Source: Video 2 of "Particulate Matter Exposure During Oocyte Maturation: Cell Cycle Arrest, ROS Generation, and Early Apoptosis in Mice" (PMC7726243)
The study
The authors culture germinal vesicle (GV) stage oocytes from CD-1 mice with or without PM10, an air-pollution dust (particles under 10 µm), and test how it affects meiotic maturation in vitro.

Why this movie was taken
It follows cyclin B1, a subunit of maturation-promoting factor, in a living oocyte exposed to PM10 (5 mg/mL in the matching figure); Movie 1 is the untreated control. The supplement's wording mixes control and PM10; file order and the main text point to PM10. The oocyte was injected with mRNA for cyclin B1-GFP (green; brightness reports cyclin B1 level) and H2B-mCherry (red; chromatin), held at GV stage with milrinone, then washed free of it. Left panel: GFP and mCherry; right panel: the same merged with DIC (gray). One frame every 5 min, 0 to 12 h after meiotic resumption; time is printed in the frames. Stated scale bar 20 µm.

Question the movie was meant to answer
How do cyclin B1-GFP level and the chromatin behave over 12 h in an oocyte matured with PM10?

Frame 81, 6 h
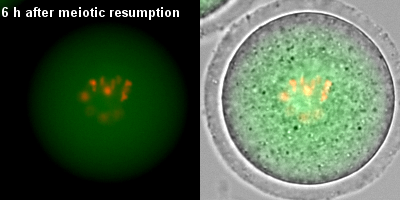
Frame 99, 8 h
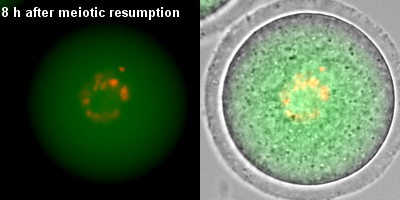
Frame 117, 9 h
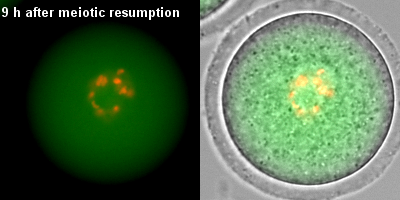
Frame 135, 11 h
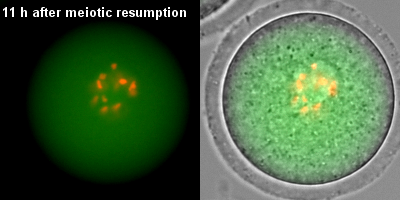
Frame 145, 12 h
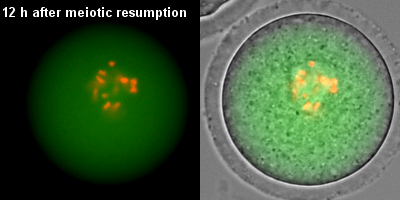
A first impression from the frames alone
Two adjacent oocytes diverge: the neighbour loses cyclin B1-GFP while the central oocyte keeps it. Seen: the neighbour's cyclin B1-GFP is still clear at about 10 h and nearly gone by frames 135-136, while the central oocyte stays bright with unaligned chromosomes. A shared lamp or bleaching change cannot explain opposite behaviour. Established: loss of cyclin B1 normally reports APC/C-Cdc20 activation at anaphase I. Inference: if both cells had the same treatment, PM10 does not impose a uniform block. Each oocyte may pass or fail a checkpoint threshold, perhaps depending on reporter dose or individual damage. The neighbour's chromosomes are out of view, so leakage or death is also possible.

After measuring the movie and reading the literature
Neighbouring dust-treated egg cell escapes the cyclin block
Next to an egg cell stalled with high cyclin B1, one other cell, probably in the same dust-treated dish, lost its cyclin signal at about 10.3-11.3 hours and then changed outline, probably because it was dividing; the paper already says that some treated egg cells do this.

What could not be tested comes first: the neighbour's chromosomes and polar body are outside the picture, there is no viability dye, and its treatment is inferred from the shared field. So cyclin loss is seen, anaphase is not.

A mouse oocyte leaves meiosis I by destroying cyclin B1; unattached chromosomes hold this back through the spindle checkpoint (established; same reporter in PMC3220673). The featured PM10 oocyte stays held: its cyclin B1-GFP climbs, plateaus to 12 h, and its chromosomes stay scattered.

A second oocyte, cut off by the frame corner, does otherwise: 1 of 2 visible. Its green sags slowly until about frame 124 (10.25 h), then falls within an hour below the display floor at frame 136 (11.25 h), in both panels. The central oocyte does not dim, and the neighbour's edge does not move meanwhile. Lamp, bleaching, drift and departure therefore fail.

Division or death? In the control movie 2 of 2 oocytes lose the signal, falling by at most 15% and 11% of peak per frame; the PM10 neighbour falls by 14%. The control centre separates its chromosomes at the floor and has a polar body within 25 min. The PM10 neighbour's outline turns S-shaped, with a trend from about frame 140 and clearly at 144-145, while the central oocyte's facing edge is unchanged. Its granules and cortex persist. Against this, the change is later than in the control, is about 1 px, and one of two fit measures only reaches its earlier maximum. PM10 also raises annexin V in the paper, so death is not excluded. I put meiotic exit at about 80%.

The reader's point that PM10 need not block every oocyte is right but already printed. The paper says some PM10 oocytes with polar-body extrusion degraded cyclin B, citing this movie, and counts 97 of 125 reaching MII at 5 mg/mL. By that count the displayed arrested cell is a minority outcome at 12 h, and the supplement's 'stable' describes that cell. A threshold set by reporter dose or individual damage is untested. Timing alone varies without PM10: the two control cells reach the floor 75 min apart, and the PM10 neighbour is 40 min behind the slower one, weak evidence of delay.

What remains new is only that an unremarked escaping oocyte sits in the corner of this movie, faintly visible also in Figure 2A. The 56 individual traces behind Figure 2B, each with its chromosome outcome, would settle the rest.

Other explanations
Lysis, leakage or dying cell: about 8%. For: chromosomes unseen, outline distorts late, and the paper reports more annexin V signal with PM10 and a few dead cells at 12 h. Against: loss takes about an hour at control-like pace; granule contrast 0.12-0.15 before and after; sharp cortex 45 min after the floor.
Slow APC/C leak or cyclin loss without division: about 6%. For: outline change is small and late compared with the control. Against: fast terminal fall and S-shaped outline.
Focus, drift or leaving view: about 3%. For: shift of about 1 px at 137-138. Against: green was already zero at 136 with the edge fixed.
Lamp, exposure, bleaching or rescaling: under 2%; central green is steady.
Separately, the movie not being PM10: under 5%. Figure 2A shows this field as 5 PM10, although the supplement wording is confused.

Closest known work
PMC7726243 (opened; nearest, the source): states that some PM10 oocytes degrade cyclin B and extrude a polar body. Left as new: only that one such cell sits unremarked in the corner of Movie 2, with a decay curve.
PMC3220673 (opened, passages): cyclin B1-GFP in paired oocyte halves; loss delayed in the half with chromosomes. Same reporter and logic, no toxicant.
PMC4659839 (opened, passages): individual securin-YFP traces in DNA-damaged and undamaged oocytes. Same APC/C inhibition idea, other substrate and agent.
PMC9436911 (opened, passages): nivalenol lowers polar-body extrusion from 73% to 35%, again a partial block; no neighbour comparison.
PMC4667640, PMC5665484 (search abstracts only, not opened): DNA damage causes checkpoint-dependent MI arrest.

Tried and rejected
Lamp/bleaching, drift/focus and leaving the field: tested and rejected. Raw DIC standard deviation fell from about 17 to about 12 as green faded, which could suggest lysis; it mixes green with DIC level, and the high-pass contrast normalised to local grey did not fall (0.133 at frame 125, 0.123 at 145). My first statement that the cortex changes from frame 138 and is 'indented' was too strong: the fit is resolved only at 144-145 and the shape is a shoulder with a slight concave flank. The arc tracker also fails once in the control before its polar body (residual 5.78 maximum, typical 0.35), so its large later values (6-7) agree with the visible polar body but are not used as a calibration. Reporter-dose threshold: untestable with two cells; initial neighbour green was higher (54.6 vs 32.7) but at different places and depths.

